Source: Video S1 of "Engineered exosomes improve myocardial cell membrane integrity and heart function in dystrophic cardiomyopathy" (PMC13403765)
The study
The authors use DmdΔ4 mice, which carry a 4-bp deletion in exon 4 of the dystrophin gene, as a model of Duchenne heart disease. They test exosomes from mouse bone-marrow mesenchymal stromal cells carrying a cardiac homing peptide (Exo-CHP), in mice and in cultured cells.

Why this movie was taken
The text cites Video S1, the only video it mentions, where primary cardiomyocytes from DmdΔ4 mice are used for calcium-content and membrane-integrity assays. The file is one panel of transmitted-light, relief-like microscopy of cultured cells; no fluorescent marker is apparent or described for it. Whether these cells are untreated or received Exo-CHP is not stated, and the culture may contain other cell types. The scale label reads "100 像素" (100 pixels), so physical size is unknown. Frame interval and real duration are not given.

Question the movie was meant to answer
Not stated; presumably, what do the cultured primary cells look like, and do any of them move or change shape over the recording?

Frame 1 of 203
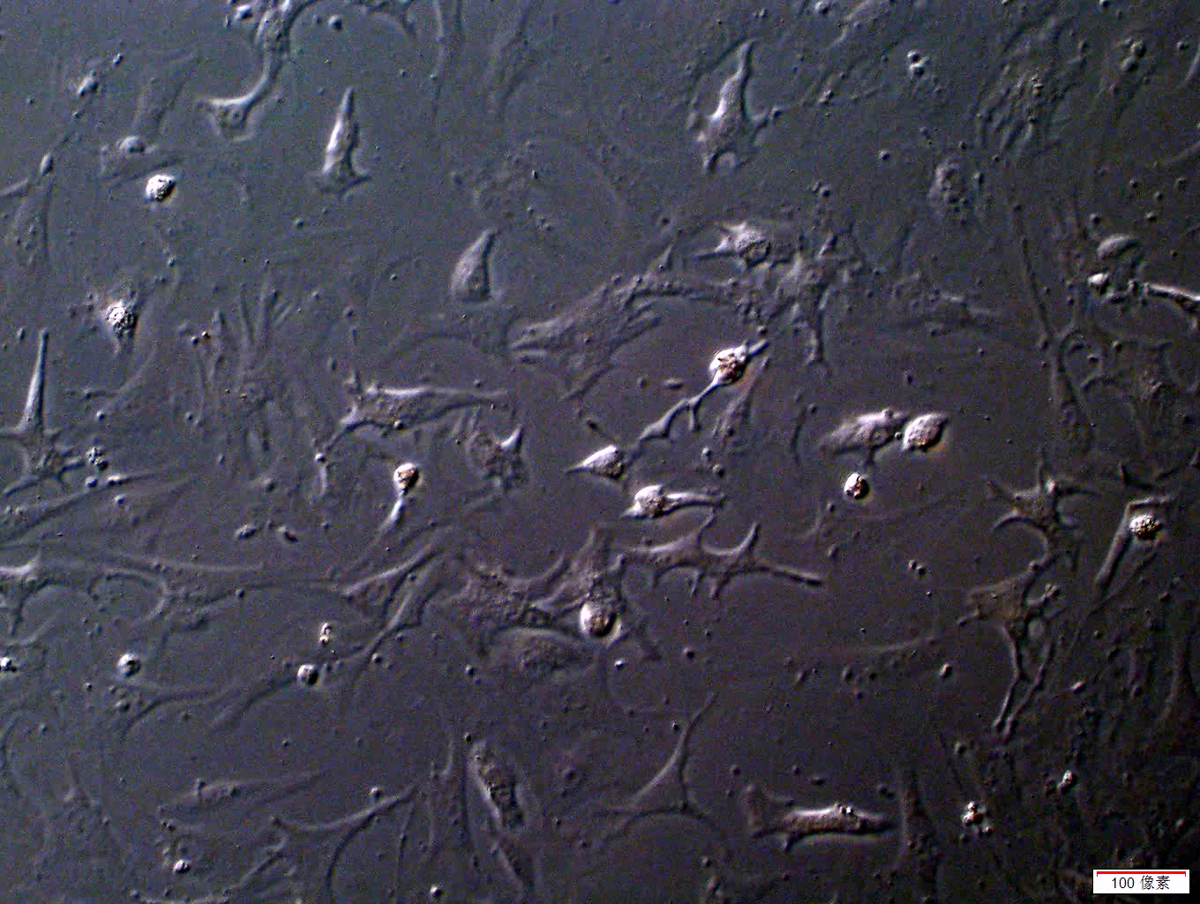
This is probably a primary heart-cell culture from DmdΔ4 mice, in which cardiomyocytes may share the dish with fibroblasts and other non-muscle cells. In a healthy cardiomyocyte, depolarization opens L-type calcium channels, the entering calcium triggers further release from the sarcoplasmic reticulum, and the sarcomeres shorten until SERCA and the sodium-calcium exchanger clear the calcium. Dystrophin ties cortical actin to the dystroglycan complex and the matrix, so the membrane withstands each contraction. Other work shows that without it the membrane is less stable and calcium entry rises (PMC9675567). The study measures calcium content and membrane integrity in such cells; this unlabelled view can report only shape and movement.

The culture is mixed in its attachment. Many cells have spread thin and anchored through branched or tapering processes, some reaching neighbours, so their adhesions and cytoskeleton are at work; very thin cells, barely outlined, occupy some of the dish between them. Others are compact and thick, giving strong relief, and several of these still hold a process on the dish; they could be contractile myocytes, poorly spread cells or cells retracting under stress. The small, granular, rounded cells may be dying or detaching. No striations are resolved, so shape alone cannot identify the myocytes; rhythmic shortening would be the best clue, and one frame cannot show it.

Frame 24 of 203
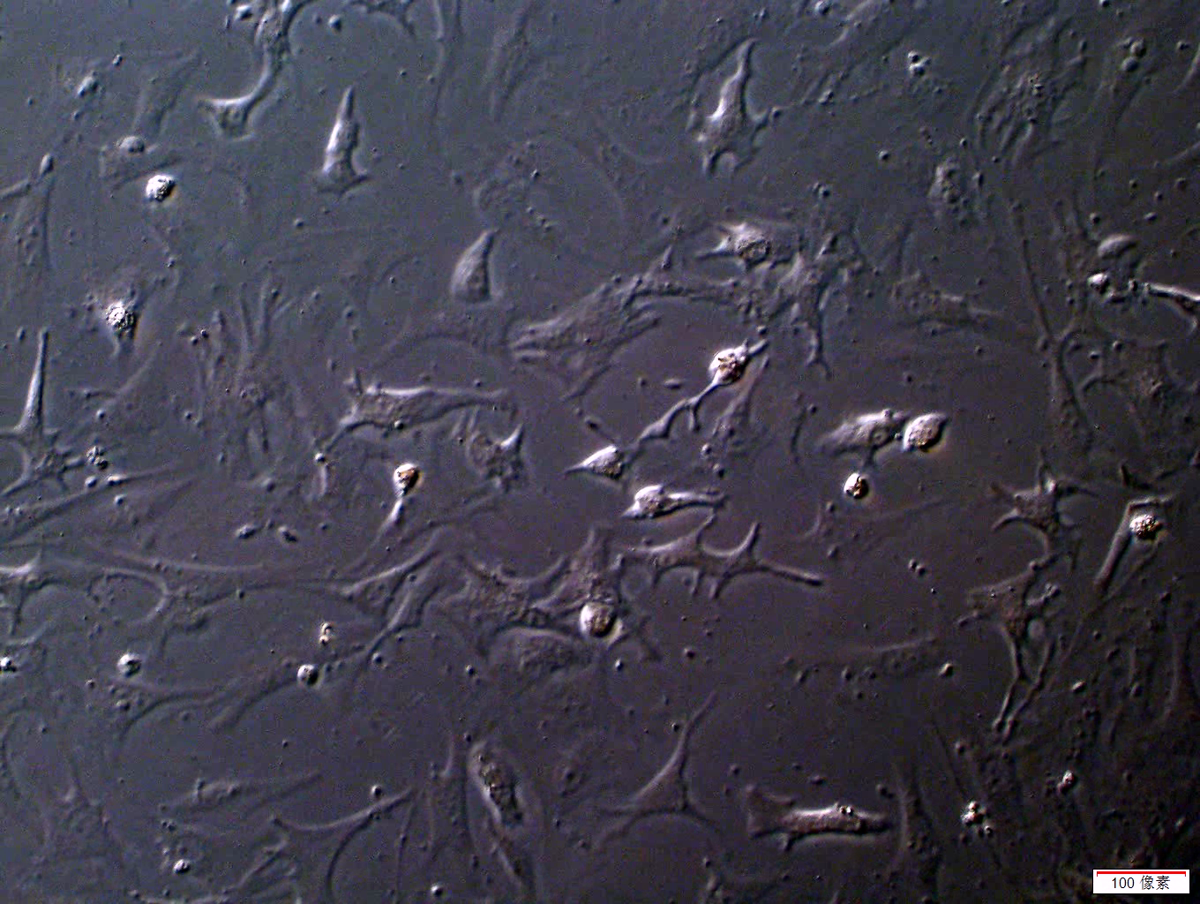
Several cells are beating. The rounded cell with the long, branched process shifts and springs back at frames 14, 18 and 23, mostly within one frame, and its cone-shaped neighbour and a fan-like flat cell move with it. A second group, a compact spindle-shaped cell with the spiny and round cells touching it, relaxes just after frame 1 and twitches at about 13, 16 and 20. An elongated cell and its ragged, granular neighbour keep a third rhythm, with strong beats at 4, 14 and 17. Brief, repeated, reversible shifts shared by linked cells are what calcium-driven sarcomere shortening produces, so each group probably contains a working myocyte. Other work records spontaneous contraction in neonatal mouse heart cultures (PMC9541716).

A cell at the field margin pulls back its process at frame 8, by about a tenth of a compact cell's width, and a granular, rod-like cell twitches alone at 23. The single-stalked round cell and many flat cells stay still, so the movement is not drift. Flat cells that move may be shortening themselves or being tugged. The shifts of the branched cell are only about a fiftieth of its body, so its outline barely changes, and no rate can be given because the frame interval is unknown.

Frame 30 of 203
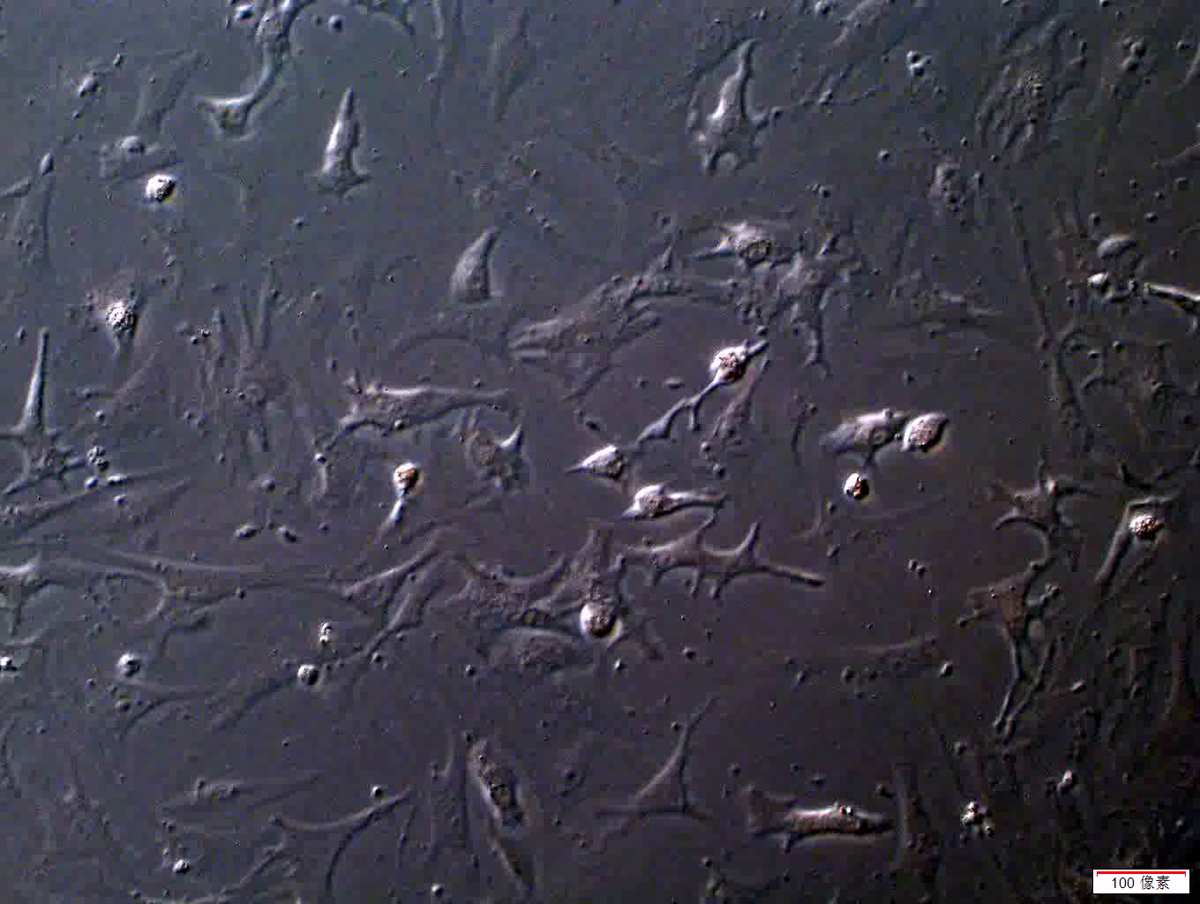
Beating continues, and the interval ends with the branched rounded cell caught mid-contraction: its body shifts at frame 29 and is still displaced in frame 30, together with its cone-shaped neighbour and the fan-like flat cell. The spindle, round and spiny cells twitch at 25 and 28, and the elongated cell with its ragged neighbour at 25–26 and 29. The second group therefore moves one frame before the branched group near the end, as it did at 13 and 14. An impulse passing between them would give that order, though two independent rhythms that happen to fall close together could too.

The rod-like cell that twitched at 23 settles back over the next few frames. Fast shortening with slower recovery is expected of a myocyte, because calcium is released faster than SERCA and the sodium-calcium exchanger remove it. The thinnest margins fade abruptly at the end while the cells beneath stay spread, which is compression and not lamellar retraction. The rounded granular cells neither bleb nor detach.

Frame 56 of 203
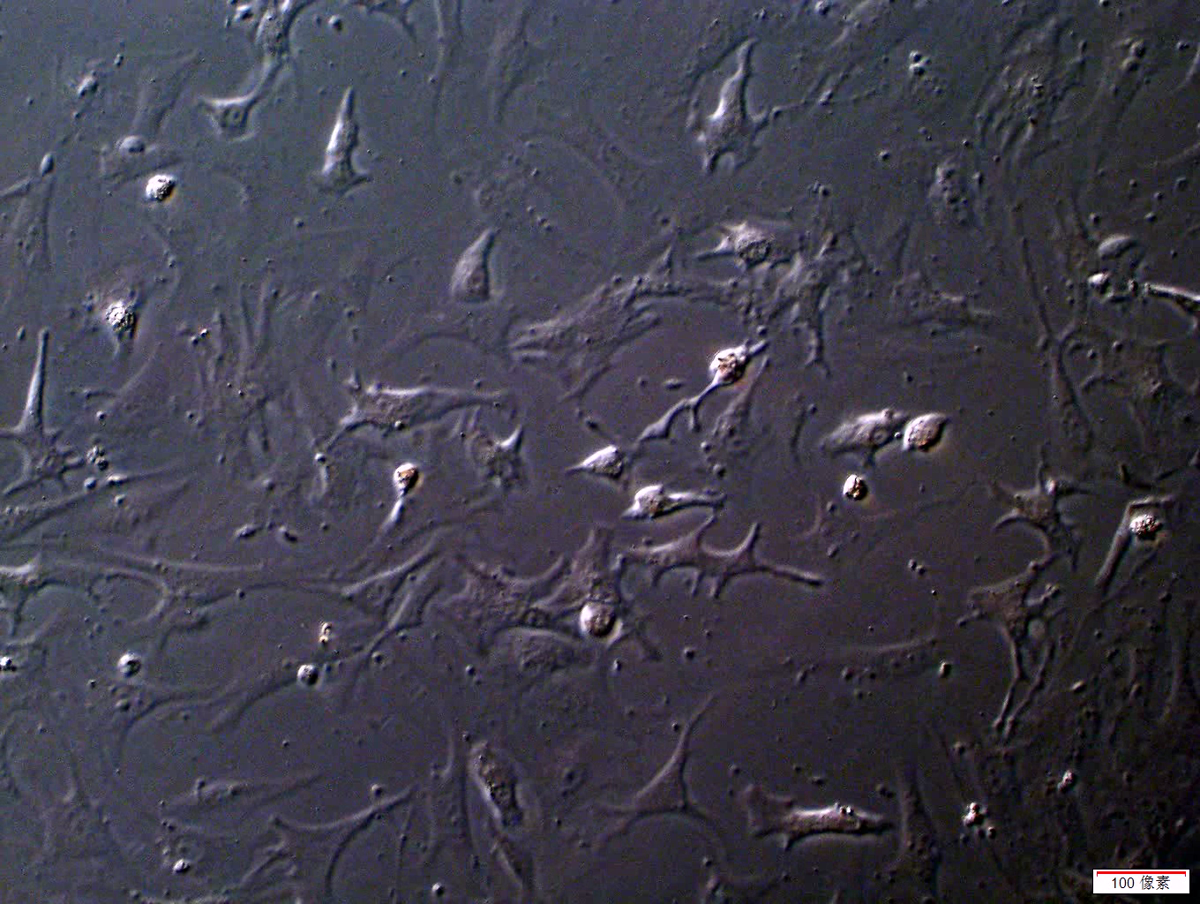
Separate rhythms now run side by side. The branched cell, its cone-shaped neighbour and the fan-like flat cell beat together at 38, 45, 50 and 55. The spindle, round and spiny group beats at 34, 37, 45 and 54, sometimes one frame ahead of them and once in the same frame. The elongated cell and its ragged neighbour beat alone at 35 and 48. Cells in contact thus move as units while the units keep partly independent time, as expected of small islands of myocytes with weak or intermittent links. Gap junctions could carry the signal within a unit, but pulling through a shared process would also move its members together.

In the touching pair, only the flatter cell, with a visible nucleus, twitches, at 34 and 49; its rounder partner does not follow, so the two are not visibly coupled. The marginal cell pulls back its process again at 45. The small granular round cell beside the pair begins to turn from about frame 44, so it is loosely held. Faint lamellar margins are sharp again in place, as expected if compression had hidden them.

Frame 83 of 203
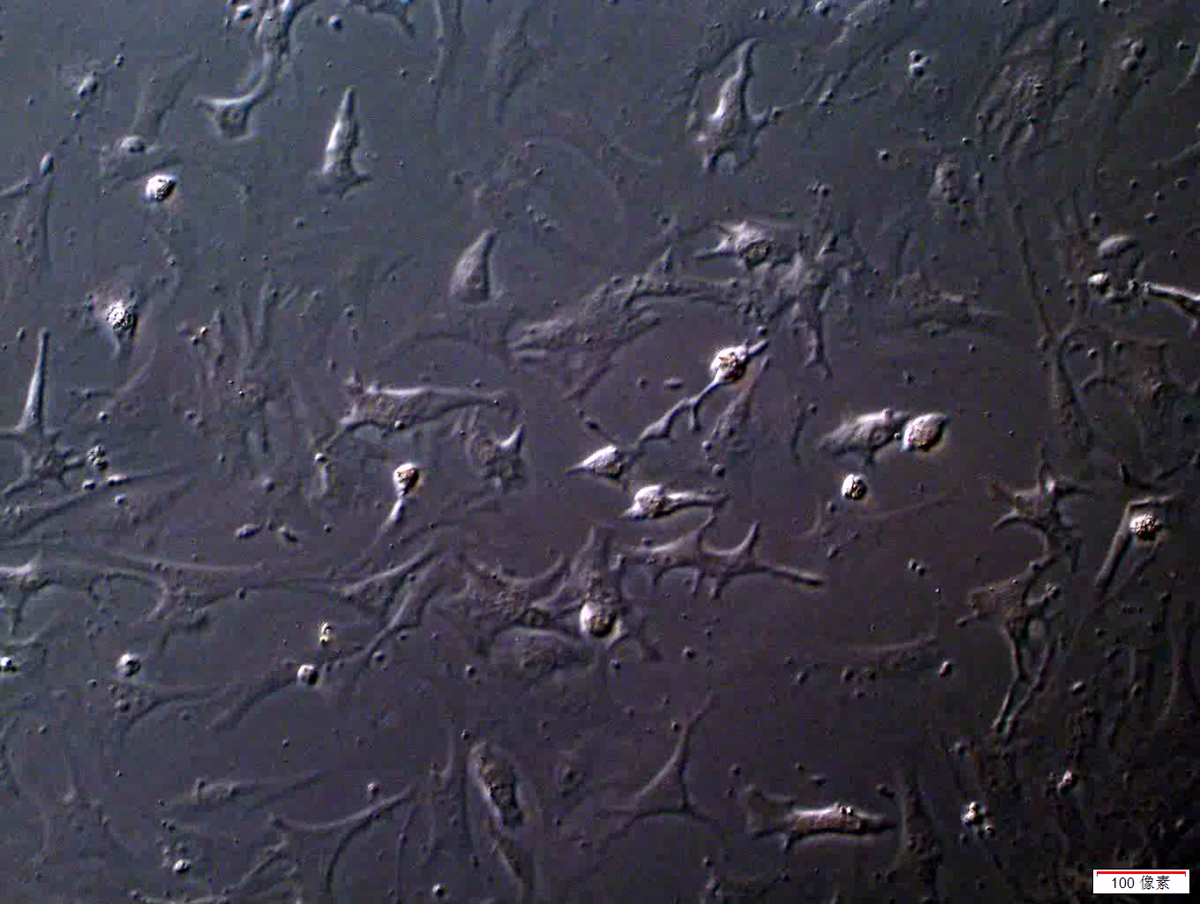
The elongated cell and its ragged neighbour beat once more at 57 and then fall still, while the other groups carry on. The spindle, round and spiny cells twitch at 58, 64, 74, 77 and 83. The branched cell, its cone-shaped neighbour and the fan-like flat cell follow at 59, 65, 75 and 78, then move with them at 83. That repeated one-frame lag is hard to put down to chance and suggests excitation passing from the spindle group to the branched group, through their contacts or by mechanical pull, with a delay. A delay visible at this frame rate may mean weak coupling, but the frame interval is unknown.

The elongated cell keeps its shape after stopping, so it has not gone into obvious hypercontracture; loss of its pacemaker drive, failed excitation or a rest between bursts could each silence it. The flatter cell of the touching pair twitches at 69, and the marginal cell at 79. The small granular round cell beside the pair keeps turning and has shifted by about a tenth of its width, without blebbing. Calcium load and small membrane leaks remain invisible.

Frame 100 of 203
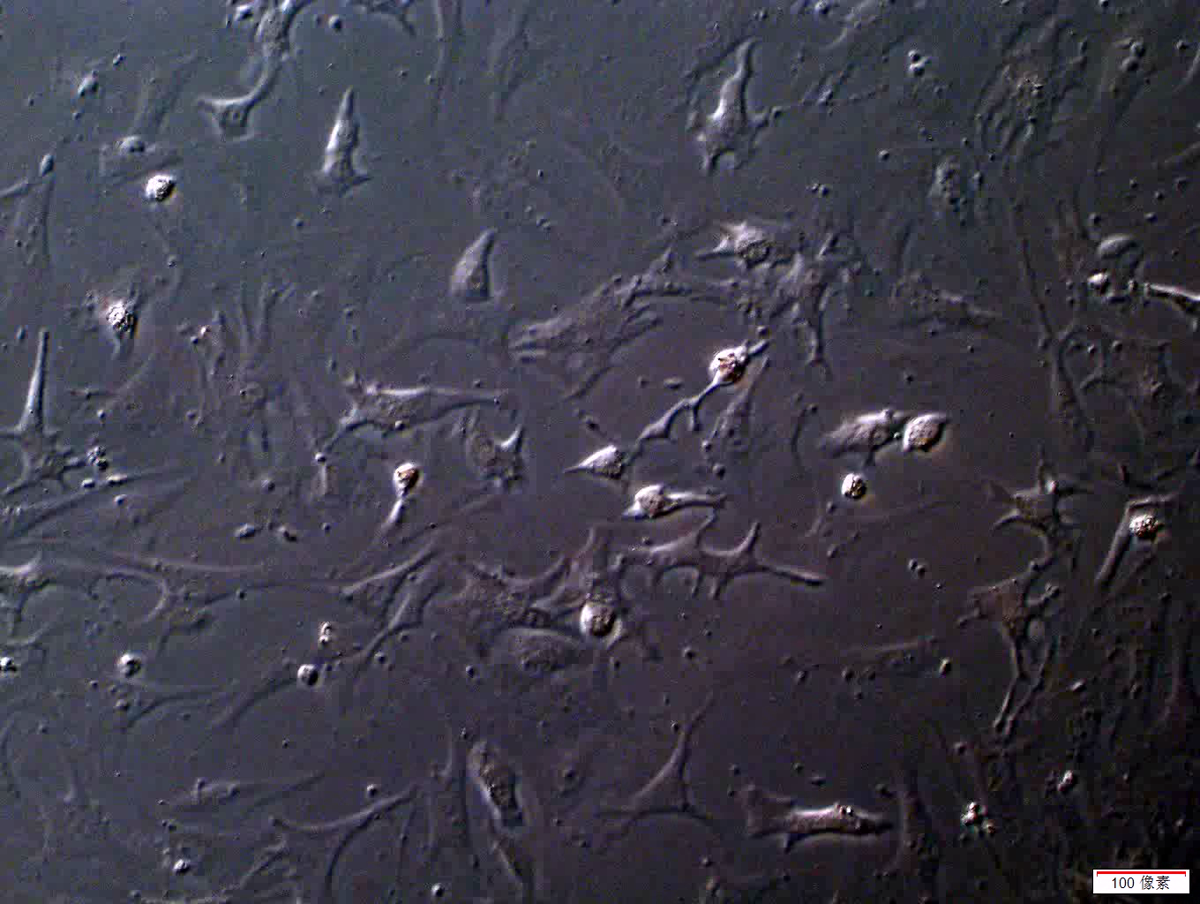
The two coupled groups keep beating to the midpoint of the recording. They move together at 83, then the spindle, round and spiny cells twitch at 86 and the branched cell with its partners at 87, repeating the one-frame order. The branched group moves again at 96, when the spiny and round cells shift only slightly. That mixture of shared and nearly solo beats suggests a link that works intermittently, though a weak pull from one group on the other is also possible.

The elongated cell and its ragged neighbour stay silent. The long, thin cells that arch between contacts, and the compact cell on a single stalk, also stay still, so force from the beating groups does not visibly reach them; they are probably non-muscle cells or unexcited myocytes. A curved cell at the field margin twitches often, at 86, 95 and 98, on its own schedule. A soft-edged patch creeps along its concave side toward the cell body, either a slow membrane ruffle or out-of-focus material drifting past. The small granular round cell has stopped shifting. The faintest margins fade again with compression.

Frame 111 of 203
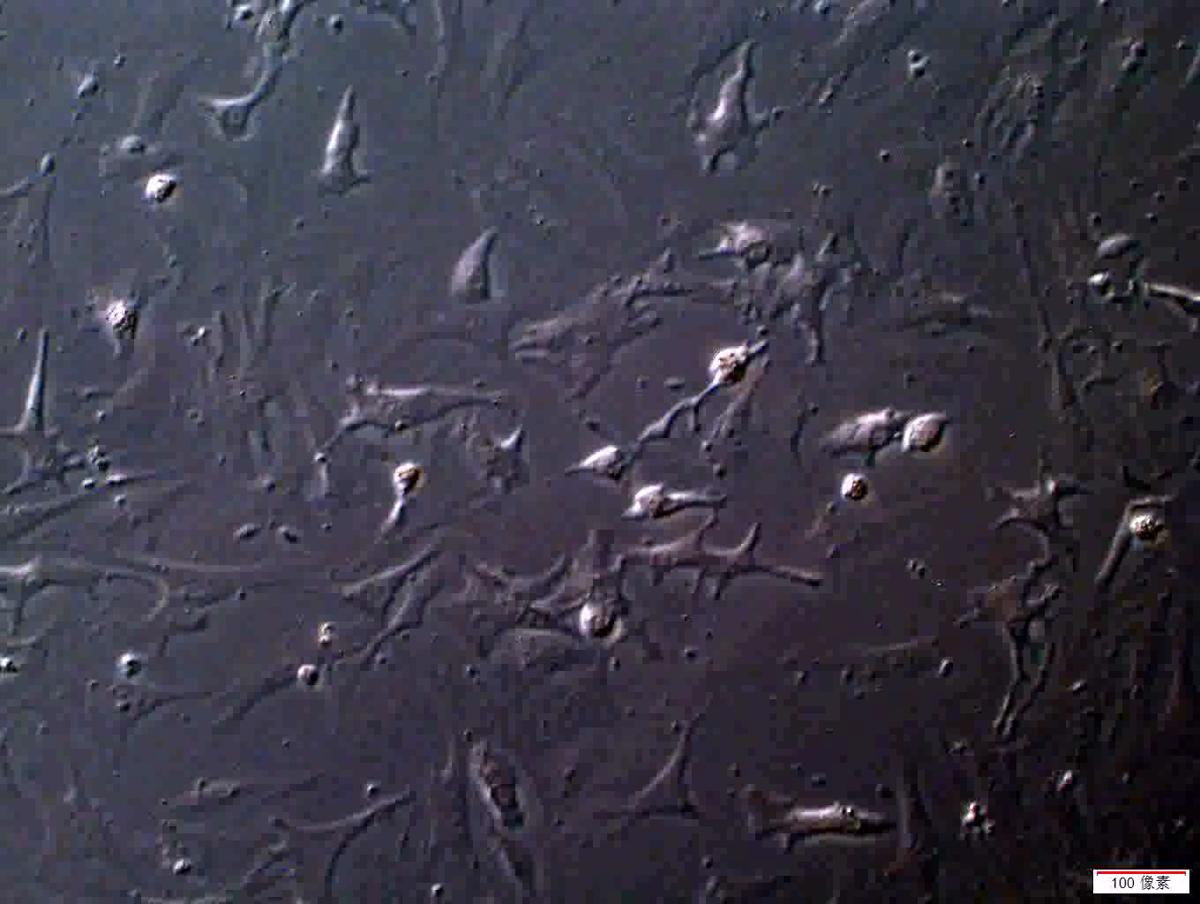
Beating continues but fewer beats stand out. The branched cell and its cone-shaped neighbour shift strongly at 103, with the spiny and round cells moving in the same frame. The spindle group shows a weaker shift near 110. The curved cell at the field margin twitches at 104 and 107, so it does not share their timing.

The two touching cells stay still here, and only the flatter one has twitched so far, at long intervals. If gap junctions joined them well, its action potential should also excite the rounder partner. The partner may be poorly coupled, unexcitable, too weakly contractile to show movement, or not a myocyte. The small granular round cell beside them has stopped shifting and keeps its outline, so its earlier turn has not led to detachment or breakup. The elongated cell remains silent since frame 57. Fine margins fade in the last frames with compression, which may also hide weak beats.

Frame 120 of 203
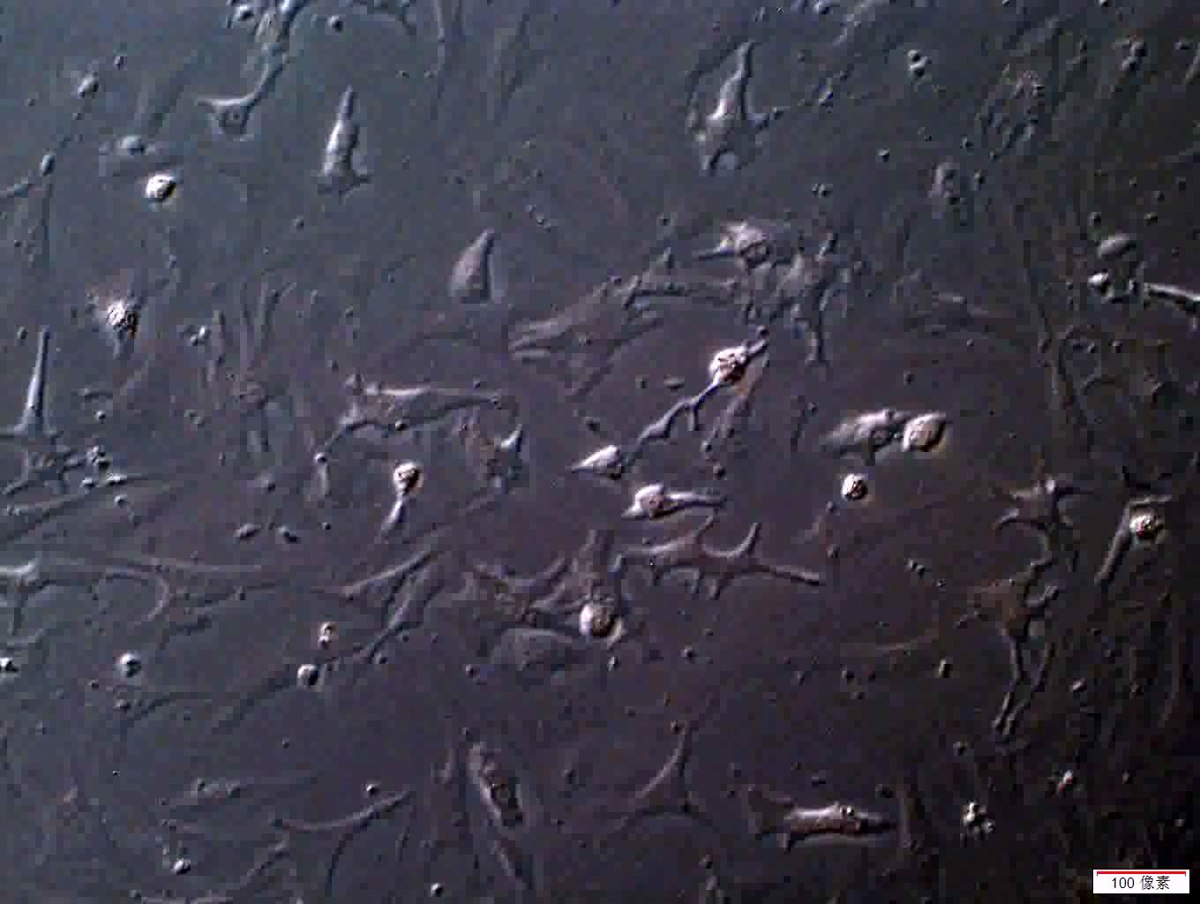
Beats are weak or hidden over this interval. The branched cell and its cone-shaped neighbour shift slightly near 113 and 117, and the round and spiny cells near 116; none is as large as the beat at 103. The curved cell at the margin twitches at about 114 and 117. Smaller beats could mean less calcium released or fewer sarcomeres recruited, but compression is heavy here and could shrink a real movement, so no weakening of the myocytes can be claimed.

The branched cell shows that a rounded body and a slender process do not by themselves mean a dying, retracting cell: it has beaten repeatedly since frame 14 while its process kept its length and its hold on the neighbour. Its process is therefore probably a stable contact that transmits pull, and may carry electrical signals too. The touching pair and the nearby granular round cell show no clear movement or breakup.

